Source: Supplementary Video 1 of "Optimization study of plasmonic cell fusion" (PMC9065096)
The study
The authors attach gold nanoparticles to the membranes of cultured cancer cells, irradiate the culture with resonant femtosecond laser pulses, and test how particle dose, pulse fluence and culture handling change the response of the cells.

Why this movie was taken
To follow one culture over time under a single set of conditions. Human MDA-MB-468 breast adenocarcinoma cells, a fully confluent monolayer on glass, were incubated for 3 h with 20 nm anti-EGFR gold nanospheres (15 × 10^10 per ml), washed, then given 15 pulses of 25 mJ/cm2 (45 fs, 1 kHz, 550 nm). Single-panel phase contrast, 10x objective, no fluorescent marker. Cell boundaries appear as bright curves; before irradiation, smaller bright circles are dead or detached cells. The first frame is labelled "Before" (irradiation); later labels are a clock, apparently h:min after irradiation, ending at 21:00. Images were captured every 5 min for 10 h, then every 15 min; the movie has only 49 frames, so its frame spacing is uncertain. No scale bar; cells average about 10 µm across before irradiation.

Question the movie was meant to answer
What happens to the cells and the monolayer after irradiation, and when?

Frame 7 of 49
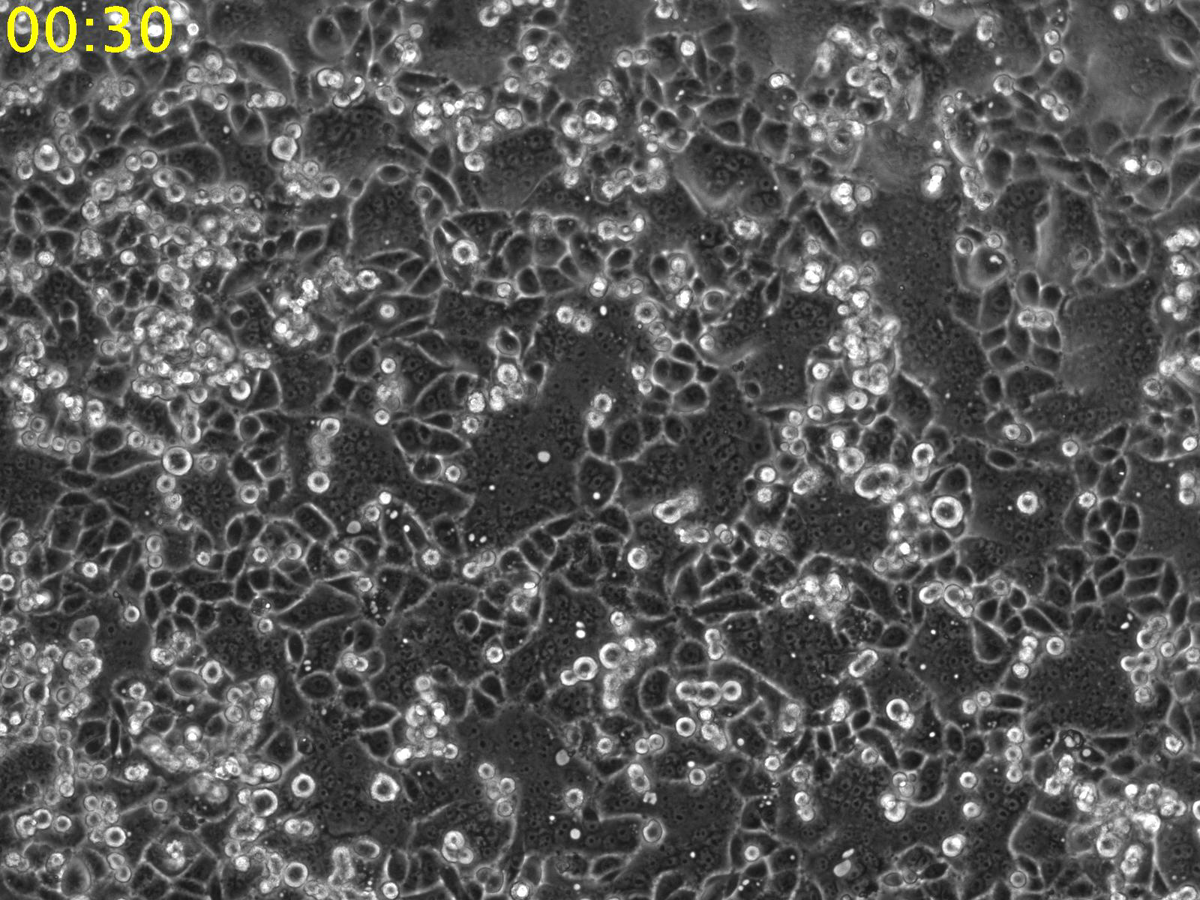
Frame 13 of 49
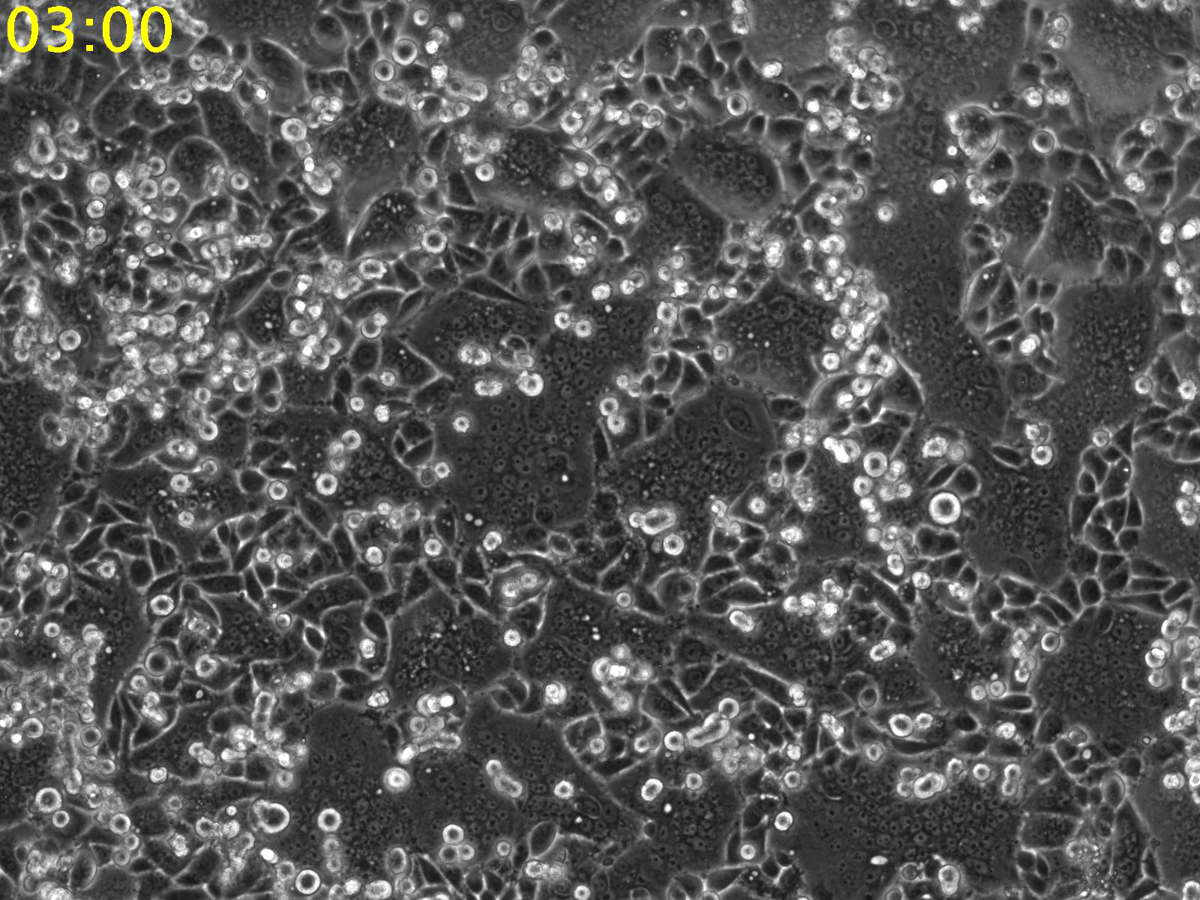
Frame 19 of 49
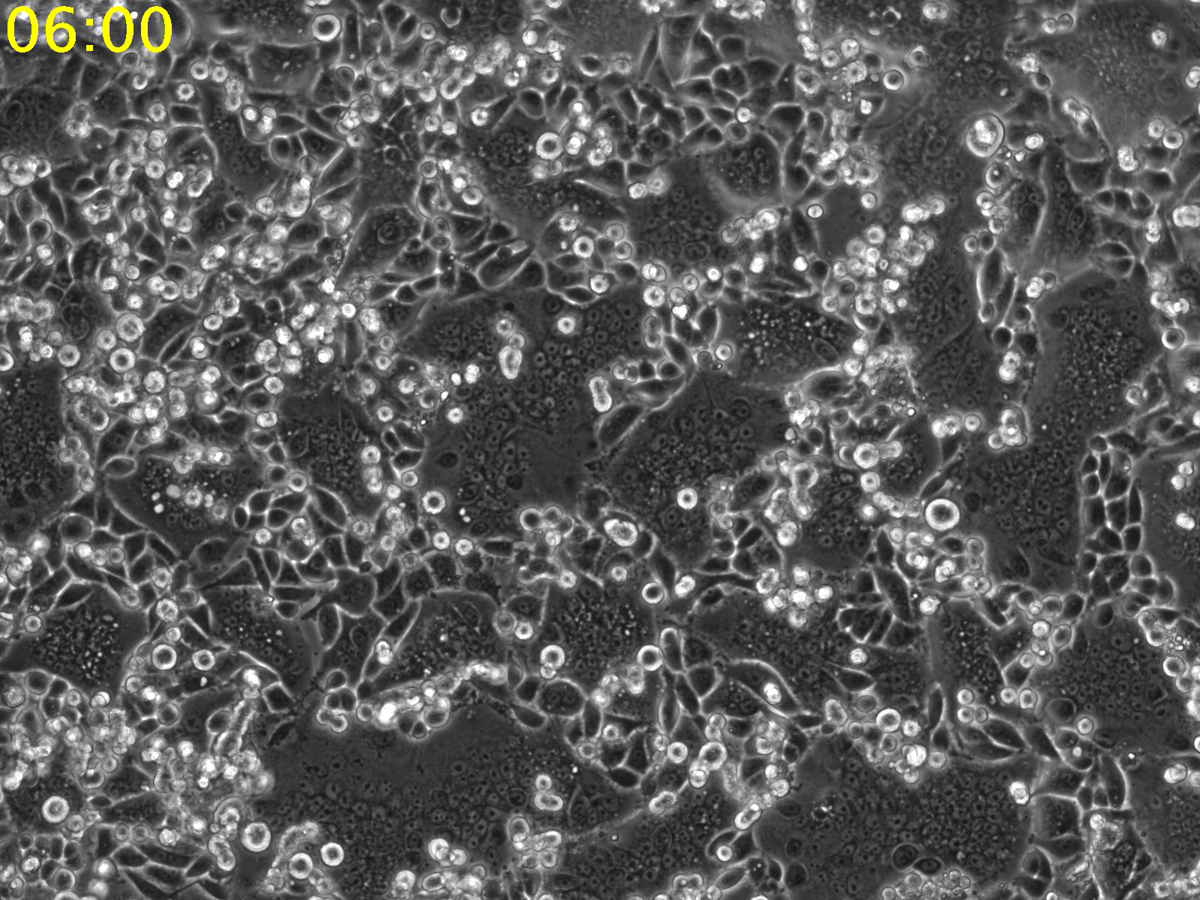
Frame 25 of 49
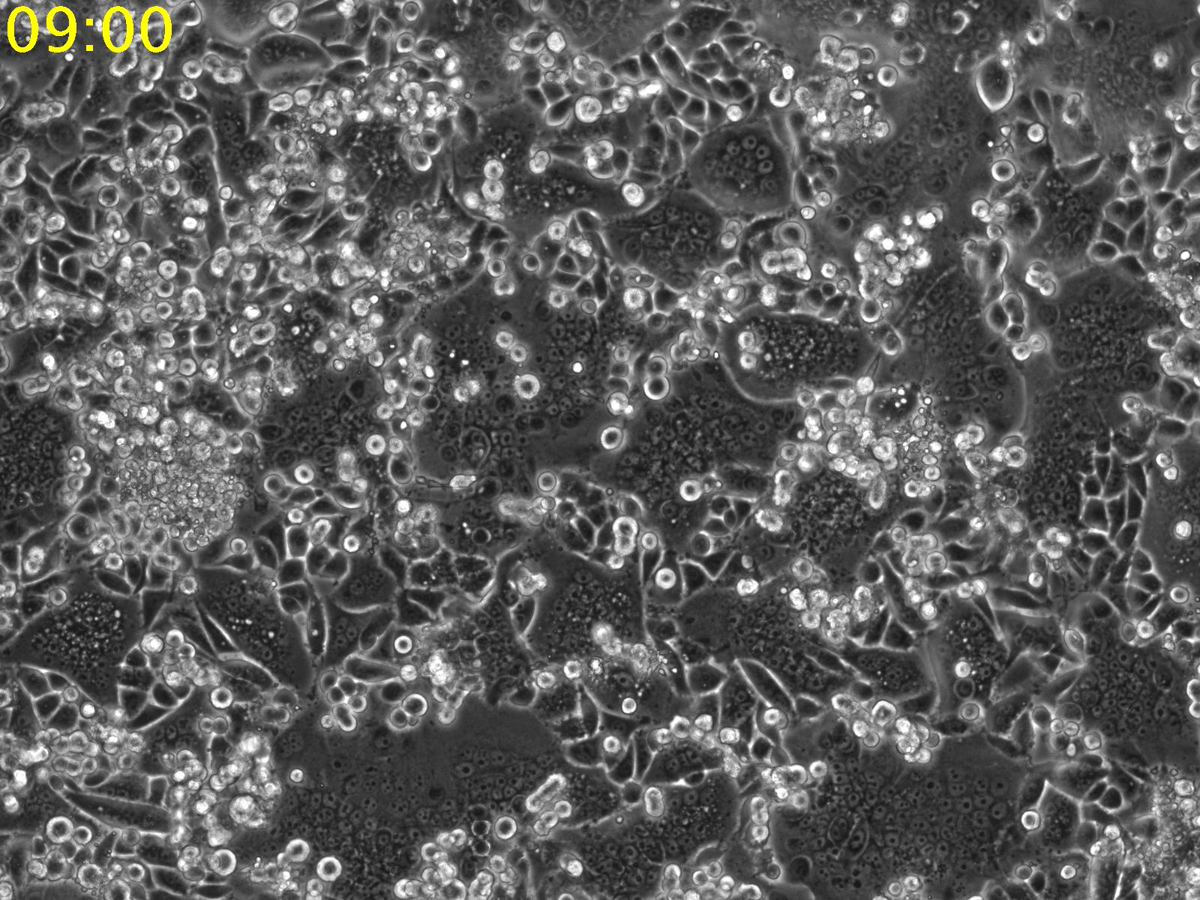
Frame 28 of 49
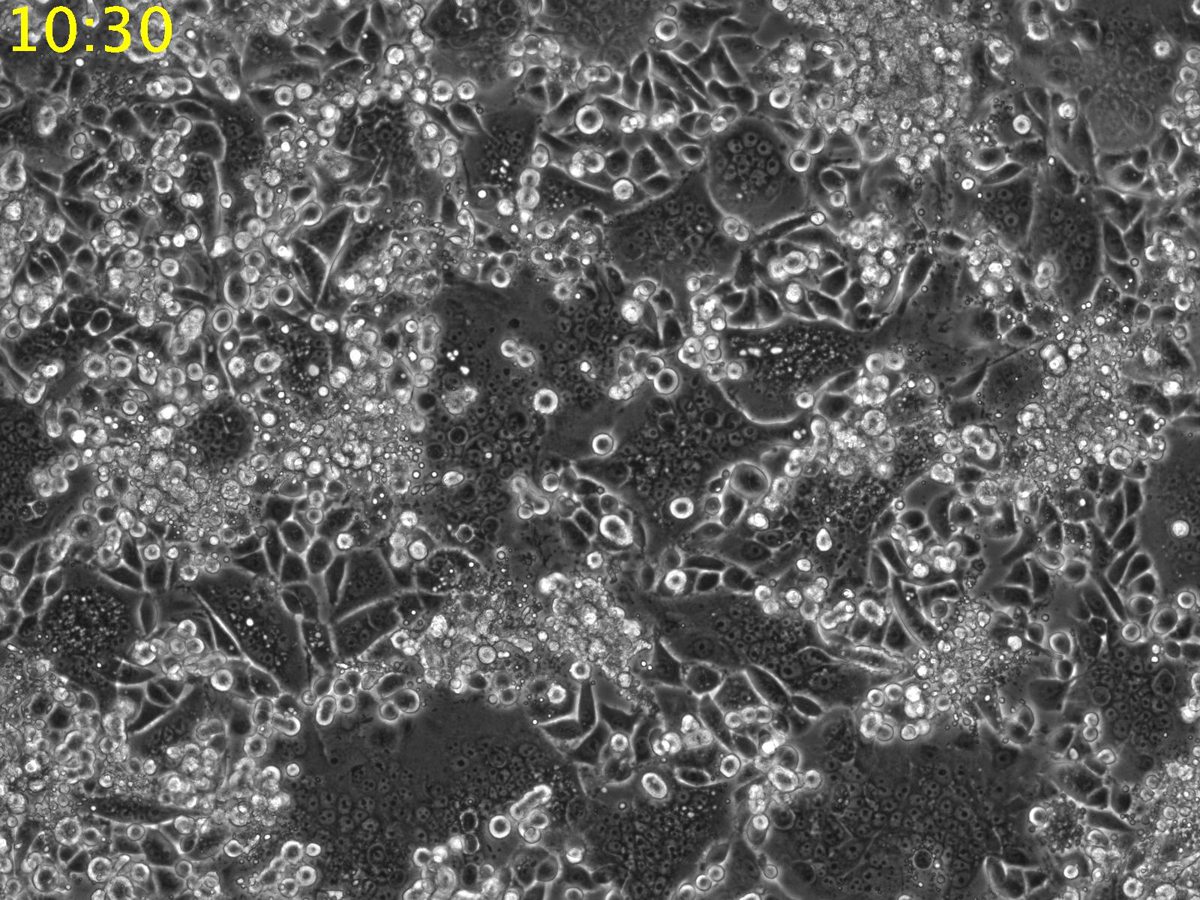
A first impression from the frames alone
A quiet period of about 8 h precedes a broad window of syncytial death, suggesting a delayed programme such as failed mitosis. Seen: syncytia form by 0:30 and stay flat until about 8:30, then most collapses fall between 9:00 and 15:00. Acute membrane leakage would be expected to kill sooner. Established: in some virus-induced syncytia, mixing of nuclei from different cell-cycle stages leads to shared mitotic entry and apoptosis. Inference: cyclin B-Cdk1 activity from late-cycle nuclei could drive a whole syncytium into abortive mitosis, and the collapse could include mitotic rounding. Slow energy or ion failure is an equally open alternative, and no chromosomes are visible here.

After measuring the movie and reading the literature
Fused giant cells die late, without visible mitosis
Giant cells made by laser fusion stay flat for about 8 to 9 hours and then collapse one by one, as the paper already reports, and in 6 of 12 collapse sites checked the nuclei clearly still looked non-dividing in the last frame before collapse, which argues against failed mitosis as the usual trigger.

What could not be tested comes first: this movie has no chromatin, Cdk1 or death marker, no inhibitor arm, and 30 min between frames. The cause of death is open.

Laser pulses and membrane-bound gold particles turn this carcinoma monolayer into flat giant cells sharing one cytoplasm. The first reader saw about eight quiet hours, then a wave of deaths, and suggested failed mitosis.

The timing is real. From frame 10 the labels step evenly and drift is small. Flat area jumps from 0.5% to 17% of the field by 0:30, holds at 20-23% from 1:30 to 9:00 and falls to 8% at 21:00. Granular texture, the mark of collapse, stays at or below 0.6% to 8:30 and climbs to 36% at 15:00. Of 17 segmented regions, 10 were scored collapsed, 9 of them between 9.5 and 15 h; some others survive.

The timing is not new. Fig 1e plots this movie as rise, plateau from 1 to 9 h, and decline to 21 h, and the text says the giant cells lose integrity after 9 h.

Nuclei, however, can be seen, which allows a partial test. A nucleus well into mitosis loses its nucleoli and outline (established). I enlarged the last frame before onset at 12 collapse sites, chosen by hand. Separate nuclei with dark nucleoli are clear in 6, partly readable in 3 and unreadable in 3; none of the 9 readable sites shows a field of condensed chromosomes. One giant cell was caught mid-collapse: its nuclei look shrunken, many still a ring around a dot, and half an hour later it is a field of bubbles. Against this, site D had visible nuclei up to frame 26 and only disordered texture at frame 27, which mitotic entry or early death could both give.

In HIV-Env syncytia, abortive prophase and nuclear fusion come before apoptosis; in the 6 clear sites here, nuclei are still separate. The paper's densest dose killed giant cells within 6 h, so the delay varies with dose; I infer damage or size over a fixed cycle clock, although size did not predict collapse time in my 10 regions.

I judge whole-syncytium mitosis unlikely (about 0.1) but not excluded within a 30-min gap, and delayed injury or stress death more likely (about 0.65). The nearest look-alike is spike/ACE2 syncytia, which bubble and tend to rupture at 12 h through caspase-9 and GSDME. Video 2 starts at 48 h and cannot test repeat. The authors' 5-min frames, and H2B, caspase and PI reporters, would settle the order of events.

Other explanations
1. Whole-syncytium abortive mitosis (first reader): about 0.1. For: mixed-cycle nuclei share cytoplasm; delay is possible; site D is compatible. Against: 6 of 12 sites clearly interphase-like in the last frame before onset, 0 of 9 readable with condensed chromosomes. Not excluded: entry and collapse inside one 30-min gap, or Cdk1 signalling without visible prophase. 2. Slow energy or ion failure, or ROS: about 0.3, a part of the best explanation; untested. 3. Neighbour or medium-borne trigger: about 0.1; some adjacent patches collapse in turn (a check map), no statistical test run. 4. Syncytia merely covered by loose dead cells: about 0.05 for main events, since granularity fills the syncytium's outline in 1-2 frames; later spread beyond outlines does inflate granular area. 5. Focus or splice artefact: under 0.02; nearby flat regions stay sharp in the same frames. The remainder is unknown.

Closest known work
Nearest: PMC9065096 (opened, the source): same culture, delay and death curve. Left as new: only the look of nuclei just before collapse, in 6 clear sites. PMC8384103 (opened, passages): spike/ACE2 syncytia form bubbles, tend to rupture at 12 h after co-culture, caspase-9/GSDME dependent; similar in timing and look, different fusogen, with death markers. PMC4558497 (opened, passages): HIV-Env syncytia undergo abortive prophase and nuclear fusion, then apoptosis; same delayed death, but here nuclei stay separate in the clear sites. PMC2423469 (opened, passages): apoptosis only after nuclear fusion, about 50% of syncytia after about 48 h; PEG-forced fusion also activates ATM. It makes the mitotic idea reasonable for non-viral fusion, with a slower course.

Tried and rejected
Results against or not helping: site D lost readable nuclei in its last frame; sites A and L are unreadable; no size-to-time relation, n = 10, and merged, drifting regions make this a weak test. Dark-dot counts are noisy: weak in regions B and D even where B's nuclei are visible by eye, and the rise at collapse is texture; not used as evidence. Granularity thresholds 18-22 missed visible collapses; 15.5-16 was used. No mitotic figure inside a fused cell was found as a positive control, so the argument rests on nucleoli and outlines being present, not on mitosis being unseen. The 12 sites were chosen by hand, not blind. A check opened an unrelated paper by a wrong id. Plasmonic-fusion searches gave no closer paper.

